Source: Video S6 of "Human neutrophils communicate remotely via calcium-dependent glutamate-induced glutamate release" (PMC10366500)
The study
The authors isolate neutrophils from the blood of healthy volunteers, keep them lightly attached to coated coverslips (semi-suspended), stimulate single cells, and use patch-clamp and fluorescence imaging to study signalling between neutrophils.

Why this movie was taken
It images extracellular glutamate around a group of neutrophils when one is stimulated, in this assay by a light touch of a glass micropipette. The bath contains glutamic dehydrogenase and NAD; glutamate drives production of NADH, which fluoresces under UV light. The video legend says Fluo-4 channel, but the text and methods describe this NADH assay. Wide-field imaging, zero-Mg2+ solution, no perfusion, 30–33°C. False colour shows fluorescence intensity; the pre-stimulus image is subtracted from the series. According to the legend, a red dot marks stimulus onset at the stimulated cell. Single panel; printed clock runs from 0 to 59360 ms. No scale bar is visible in the supplied frames.

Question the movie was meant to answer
Does the glutamate-dependent fluorescence change after one cell is stimulated, and if so where and when?

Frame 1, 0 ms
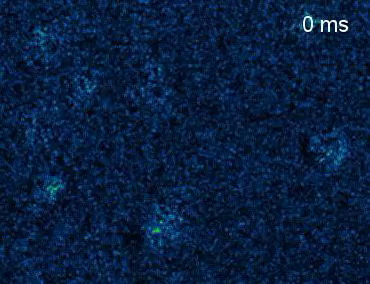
Human neutrophils sit lightly attached to a coverslip in still, Mg2+-free medium, and the bath itself is the sensor. Any glutamate they release is oxidised by glutamate dehydrogenase, which reduces NAD to fluorescent NADH. The signal therefore lags release by the enzyme's reaction time. Without perfusion, glutamate and NADH should spread by diffusion, and NADH should build up rather than wash away, so a later fall need not mean that release has stopped. Neutrophils are known from other work to release glutamate when activated. Removing Mg2+ relieves the voltage-dependent block of NMDA receptors, so if these cells carry such receptors, glutamate from one could excite itself or its neighbours. The experiment asks whether touching one cell raises glutamate there, and whether the rise reaches or recruits others.

For now the group appears quiet. No stimulus mark is visible, and the medium between cells shows only low, even noise, with no halo of NADH around any cell. About half a dozen scattered weak patches, two with small brighter spots, probably mark neutrophils. Because the resting image has been subtracted, these are small differences from baseline: slight cell movement, fluctuating NAD(P)H inside the cells or minor spontaneous glutamate release could each produce them, and this frame cannot separate them.

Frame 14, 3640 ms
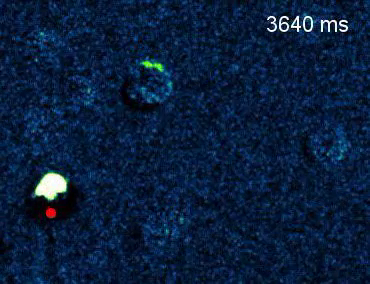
The touched neutrophil responds strongly. Its weak patch begins to brighten at 1960 ms, one frame before the stimulus mark appears at 2240 ms, then climbs to bright by 2520 ms, strongest on the side away from the mark, and saturates over most of its area by 3360-3640 ms. Contact could trigger glutamate release, raising NADH, but freely diffusing NADH should spread well beyond a cell within a second. This signal has a sharp edge and no halo, so it probably arises largely within or against the cell, from intracellular NAD(P)H or, if the legend's Fluo-4 is right, calcium. By 2520 ms a dark collar surrounds the contact side and flanks of the bright core, so the cell was probably pushed, drawn together or both, since subtraction darkens places it vacated.

One neighbour gains a bright arc on one edge and a dark crescent opposite, the pair expected from a small shift. The arc is present by 1400 ms, before the mark, so touch-evoked glutamate is unlikely to have started it. The other neighbours stay weak; recruitment is not evident yet.

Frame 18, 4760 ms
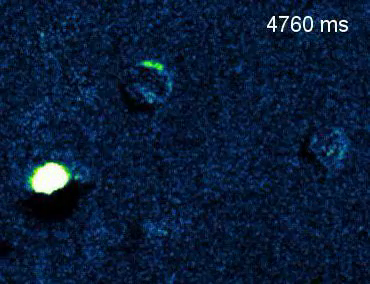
The touched neutrophil keeps moving away from the contact site, probably because the pipette is pushing a loosely attached cell; active shape change is also possible. Between 3640 and 4760 ms its saturated region shifts in small steps away from the mark and broadens, while the dark zone on the contact side widens. The shift continues after the mark disappears (last seen at 3920 ms), though the mark shows stimulus onset, not when the pipette leaves.

This weakens my earlier reading of a strong response: a resting fluorescent cell that is displaced would itself leave a bright region at its new position and a dark one where it had been. Increased NAD(P)H, calcium or nearby NADH may add to it, but saturation hides how much.

A faint patch beside the cell at 4760 ms is too weak and brief to count as released glutamate, and no spreading halo appears. The neighbour's arc dims by 4480 ms and returns, and other cells only flicker, so there is still no sign of recruitment.

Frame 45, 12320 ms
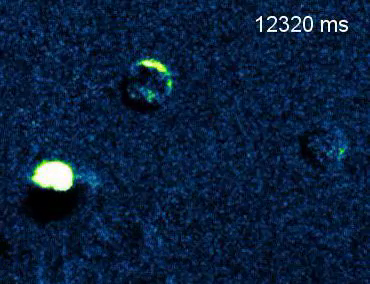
The touched neutrophil has settled into its displaced position. It makes one more small move by about 5600 ms, then its saturated region and the dark zone beside it stay nearly fixed, so most of the push or shape change is over. Faint lines running off from the contact side since the touch persist; they are probably the pipette shaft, which would mean that the pipette still holds the cell there. Saturation still hides whether its signal is rising or falling.

The faint patch beside this cell strengthens until about 10 s, then levels off to 12320 ms without spreading, whereas a single puff of NADH would disperse within seconds. It is probably a thin protrusion, displaced cell material or the pipette; steady local glutamate release remains possible.

The nearer neighbour's arc brightens and lengthens by 6160 ms, and a spot inside it brightens, then both plateau and fade slightly. Its opposite crescent darkens too, favouring a further shift, though added NAD(P)H or calcium is possible. The distant neighbour is dark on a similar side, with a flickering spot opposite, so shared drift may contribute. Recruitment by glutamate remains undemonstrated.

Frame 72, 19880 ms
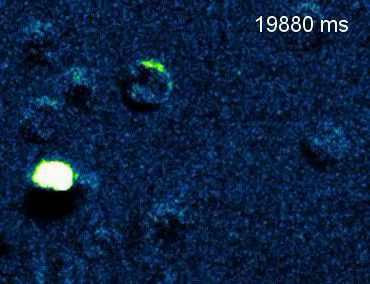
Several previously inconspicuous neutrophils appear almost together, most likely because they shift slightly relative to the resting image. They are barely detectable at 17360 ms, clear by 18200 ms and still there at 19880 ms. Each pairs a faint bright edge with a dark patch opposite, all oriented the same way as the touched cell's pair, and the distant neighbour's dark edge rotates toward that direction. Glutamate diffusing from the touched cell should instead reach near cells first and brighten the medium between them, yet near and far cells change within about a second and no halo forms.

The touched cell's outline moves by no more than about 0.1 µm, assuming cells about 10 µm wide, and the nearer neighbour's arc does not grow. Any stage drift was therefore tiny; fluid movement or a slight focus change acting on loosely held cells could add to it. A coordinated cell response is less likely, though small metabolic or calcium changes could be hidden.

The nearer neighbour's internal spot fades strongly by 17360 ms and its arc thins, probably through reshaping, bleaching or a falling intracellular signal. The touched cell stays saturated, and the faint patch beside it persists without spreading.

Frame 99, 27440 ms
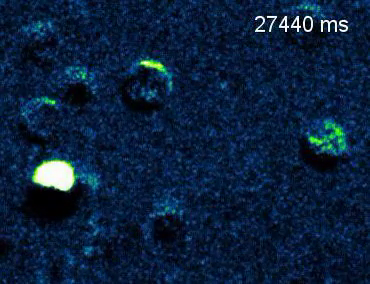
The distant neutrophil now changes on its own, the first candidate for a delayed response away from the touched cell. Its signal rises slightly by 22680 ms, dips by 24920 ms, then roughly triples between 25200 and 26320 ms and mostly holds. Much of the cell body brightens in a patchy, curved pattern, so an intracellular NAD(P)H or calcium rise is plausible. Its dark crescent also enlarges by nearly half, however, so the cell has probably moved, rolled or changed shape, and shifted contents could give part of this pattern.

A second shared shift comes first: near 22700 ms the weak cells' bright edges roughly double and the touched cell's outline moves about 0.3 µm the same way, assuming cells about 10 µm wide. It cannot explain the jump, because neither the touched cell nor the weak cells step again with it. Simple glutamate diffusion does not fit either. The gap is some 60 µm, a matter of seconds to cross, yet this cell jumps over 20 s after contact, nearer cells show no comparable rise, and the medium stays dark. A slow relay or spontaneous activation remains possible. The touched cell stays saturated.

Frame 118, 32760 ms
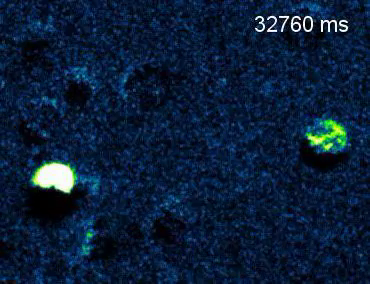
The neighbour with the bright arc abruptly moves back close to its resting position. Its arc, opposite dark crescent and internal signal hold until about 31360 ms, then collapse within a frame or two by 31920 ms, leaving little difference from baseline. Accumulated NADH or a decaying calcium signal would not erase the dark crescent at the same moment, so this cell's signal was mostly displacement.

Other cells move at the same moment. From about 31640 ms the touched cell's outline slips back toward the contact side, by about 0.4 µm by 32760 ms if cells are about 10 µm wide. A cell on its contact side, faintly edged since about 27 s, gains a clear sideways pair. The distant cell's outline does not follow, so this is not a whole-field shift; a local disturbance, perhaps by the pipette or fluid, or adhesion release could do it.

The distant neutrophil sags slightly until 28280 ms, then nearly doubles its signal by about 31920 ms as its internal bands rearrange and its dark crescent enlarges slightly. Rising NAD(P)H or calcium, moving granules, or rolling could each contribute. The medium stays dark, so spreading glutamate remains undetected.

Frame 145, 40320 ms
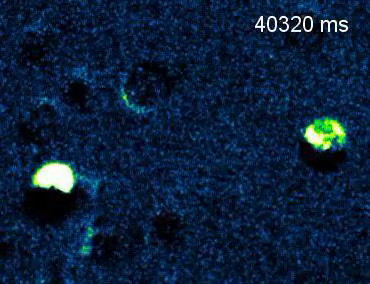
The distant neutrophil undergoes a second stepwise brightening, strengthening the case for a change inside that cell. Its signal levels off until 34160 ms, rises by about a third by 35560 ms, and then stays high, sagging slightly after 37520 ms. The previously dim part of the cell fills in and the patches nearest the touched cell become brightest. Its dark crescent grows only about a tenth, although its depth is already at the display floor. A uniform cell that merely slid would leave bright and dark areas of similar size, but here the bright one is clearly larger. Intracellular NAD(P)H or calcium probably rose, although rolling, rounding or a focus change could also concentrate or expose brighter contents. The patches stay within the cell outline, unlike NADH free in the medium.

The neighbour that lost its arc gains a bright rim on its opposite side, facing the touched cell. It appears by 33040 ms, before the distant step, and is strongest at 35280 ms. The touched cell keeps slipping toward the contact side until about 35 s, then partly returns by 37 s. Both are probably small movements rather than arriving glutamate, perhaps from one local disturbance.

The touched cell remains saturated, and the intervening medium shows no spreading signal: delayed activation is plausible, glutamate relay unproven.

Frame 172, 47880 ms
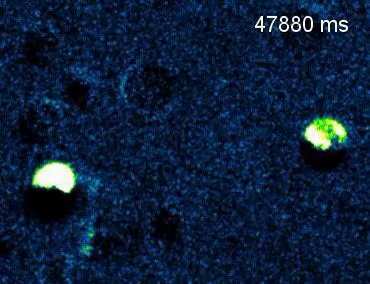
The group has reached a plateau: neither strongly changed neutrophil brightens much further or recovers clearly, and no new cell joins them. The distant neutrophil keeps the level of its second rise. Its brightest patches, on the side toward the touched cell, merge slightly while its dark crescent stays put, suggesting slow rearrangement of its contents or shape rather than another step. A sustained NAD(P)H or calcium rise would fit, but so would a cell that rolled and stayed there.

The neighbour's rim facing the touched cell nearly disappears between 43120 and 45360 ms, returns within one frame at 45640 ms, peaks at 46760 ms and fades again by 47880 ms. Whole-field brightness begins to fluctuate more after 42 s, but the rim does not follow it. Steady NADH accumulation would not produce such swings, so the cell is probably rocking on its loose attachment. That weakens any link between its earlier rim and the distant cell's second step.

The touched cell stays saturated and fixed, and the medium stays dark. Any sustained glutamate release is therefore too small, or too diluted through the bath depth, to detect here.

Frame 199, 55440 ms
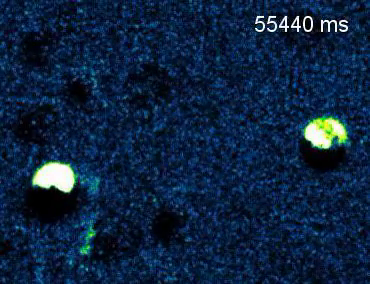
The plateau holds nearly a minute after recording began: the touched neutrophil stays saturated and in place, and the distant one keeps its raised signal, its internal patches varying only slightly. Sustained activation or a stable displaced position would still both fit.

The intermediate neighbour keeps rocking. Its rim lies on the side facing the touched cell at 49280 ms, is nearly gone by 51520 ms, returns on that side at 52920 ms, moves to the edge nearer the contact-side cells by 54320 ms and has faded by 55440 ms. Glutamate from one fixed source should not light changing edges.

Most of this cell's body is now darker than at rest, and the weak neutrophils have also darkened gradually into discs. Such a common, slow loss points to photobleaching or a focus change; consumption of NADPH by the oxidase, known in activated neutrophils, is only a guess.

The whole field brightens to 54880 ms, drops sharply by 55160 ms and recovers by 55440 ms. Medium and cells change together within 280 ms, so this is unstable illumination rather than NADH. The patch beside the touched cell flickers without spreading, so no extracellular glutamate wave is resolved.

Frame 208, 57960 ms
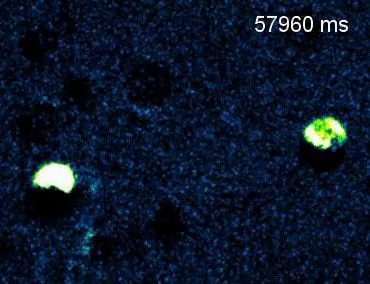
The neutrophils hold their plateau while the whole field flickers again: it brightens at 57400-57680 ms, then dims together by 57960 ms, much as it did at 55160 ms. The distant cell loses much of its saturation, but the medium, the faint patches and several weak cells darken in the same 280 ms. Neither cellular recovery nor clearance of NADH from a still bath should act everywhere that fast, so a drop in illumination is more likely and the distant cell's fall should not be read as its activation ending.

The dimming does reveal unequal signals: the touched cell stays almost fully saturated, while the distant cell shows bright lobes around a dimmer interior. That pattern fits uneven cytoplasmic NAD(P)H or calcium signal, perhaps around a lobed nucleus, but a rolled cell would also fit.

The neighbour between them keeps its dark body, while its rim facing the touched cell returns weakly at 56280 and 57120 ms and fades between, consistent with continued rocking. No halo spreads through the medium.

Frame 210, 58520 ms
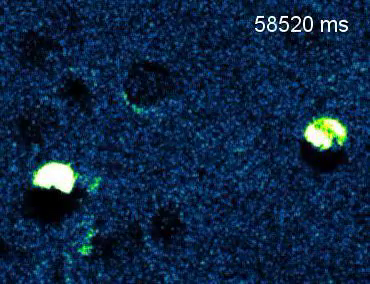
The neutrophils have not visibly changed state. The whole field recovers from the dip in two steps by 58520 ms, and the distant cell regains much of its saturation along with the medium and the faint patches near the touched cell. This reversal supports a brief loss of illumination rather than an ended and restarted cell response. The brighter medium is not a glutamate wave either: the rise is broad, with no gradient away from any cell, and NADH would need seconds to diffuse across the group.

The distant cell keeps its bright lobes, separated by a dimmer diagonal band, through the recovery, so uneven contents are real; uneven NAD(P)H or calcium and a rolled cell both still fit.

The intermediate neighbour's rim facing the touched cell returns with the field brightness. Illumination alone is unlikely to account for it, because the field was just as bright at 57680 ms with less rim, so the cell is probably still rocking.

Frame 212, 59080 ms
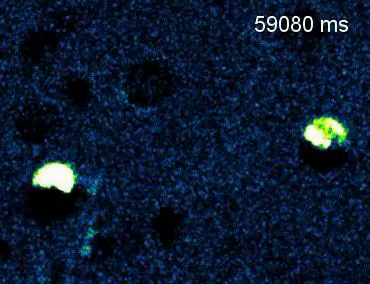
The neutrophils show no new response. The field holds near its recovered level at 58800 ms, then dims again by 59080 ms, taking the medium, the patches near the touched cell and the intermediate neighbour's rim down together. This third sharp dip in about 4 s strengthens the case for unstable illumination, because NADH in a still bath should neither vanish nor return this fast.

The dip deepens the weak neutrophils' dark discs, which had already been darkening gradually relative to the medium. A fractional loss of light removes more signal from a cell that already fluoresced at rest than from dimmer medium, so the discs probably reveal resting NAD(P)H or dye; their slow darkening fits bleaching or focus change. This makes NADPH consumption by the oxidase, my earlier guess for the intermediate neighbour, still less necessary.

The touched cell stays saturated, and the distant cell keeps its lobes while losing only a little brightness. Both retain their positions and dark crescents, and no halo of glutamate-dependent NADH emerges.

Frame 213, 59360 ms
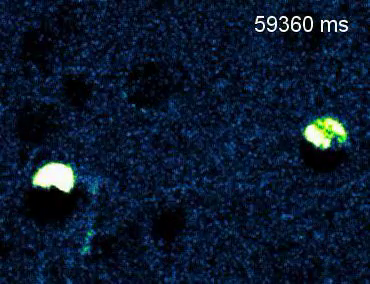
The neutrophils end the recording without a new response. Over this last 280 ms the touched cell stays saturated and in place, and the distant cell keeps its lobes, with the dimmer band between them slightly clearer. The medium stays at about its dimmed level, the weak cells remain dark discs and the intermediate neighbour's rim is almost gone, all within the recent flicker.

Over the minute, the touched cell's signal changes at once, and the distant cell's more than 20 s later, in two jumps joined by a steadier climb. Both signals stay inside cell outlines beside dark crescents, so displacement probably explains much of the first, while intracellular NAD(P)H or calcium may add to the second. No NADH halo crosses the gap, so the movie by itself does not show glutamate passing from one neutrophil to another. Release too small or too diluted to detect remains possible, and measuring it would need unsaturated traces corrected for movement and illumination.

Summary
Touching one loosely attached neutrophil should release glutamate if the cell signals that way; glutamate dehydrogenase would then convert it to fluorescent NADH that spreads through the still bath. At 0 ms the cells are quiet. The touched cell brightens from 1960 ms, one frame before the stimulus mark, saturates by about 3500 ms and shifts away from the contact, settling by about 5600 ms beside a dark zone where it had been.

The intermediate neighbour carries a bright arc from 1400 ms, loses it at 31920 ms, then shows a rim on its opposite side from 33040 ms; it probably rocks on its attachment. Weak edge pairs appear across the group around 18 s and sharpen near 22700 ms, suggesting small common shifts. As the arc vanishes, the touched cell slips back slightly and a contact-side cell moves, so a local disturbance is likely. The distant cell jumps by 26320 ms, climbs steadily to about 32 s, jumps again by 35560 ms, then holds. Field-wide flicker grows after 42 s, with sharp dips at 55160, 57960 and 59080 ms that probably reflect illumination. No halo spreads at any time.

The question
The movie answers this partly. Fluorescence changes after the touch, first at the touched cell (2520–3640 ms) and more than 20 s later at the distant cell (25760–35560 ms). The paper's text reads such rises as glutamate at the stimulated and neighbouring cells. Whether they depend on glutamate is not shown here: both signals stay within cell outlines, paired with dark crescents (12320, 40320 ms), and the medium stays dark between cells. Displacement explains much of the first signal; intracellular NAD(P)H or calcium may add to the second, whose bright area is larger than simple sliding predicts. In the companion movie, by file order probably the one with CPP, a touched cell also gains a bright and dark pair, so that pair alone is no evidence of NMDA receptor signalling; no other cell there visibly brightens across its body, but one example of each cannot show that CPP caused this. Saturation, subtraction and unstable illumination hide small changes, and weak or diluted release remains possible. Demonstrating glutamate dependence would need controls lacking the enzyme or NAD.

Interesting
1. The distant neutrophil brightens in two jumps with a climb between them and holds, its contents forming bright lobes, while weaker cells slowly darken. This could be delayed activation, with signal excluded from a lobed nucleus, or a cell that rolled or rounded up. Confidence in activation is low to moderate. Test with ratiometric calcium imaging, a nuclear dye, transmitted light and untouched controls.

2. The intermediate neighbour's bright edge flips from the side away from the touched cell to the side facing it, with an abrupt return between, just as the touched cell slips back. This could reflect adhesion release, active crawling or passive motion driven by fluid or the pipette. I am fairly sure it moved, unsure why. Test by labelling membrane and integrins, tracking beads for flow, and blocking integrins.

3. The touched and distant cells end displaced in a similar direction, but more than 20 s apart, and weaker cells were nudged the same way between these times. Local flow, slight drift or directed movement could do this. Confidence in any shared cause is low. Test by tracking many cells with drift markers, with and without contact, and comparing CPP.

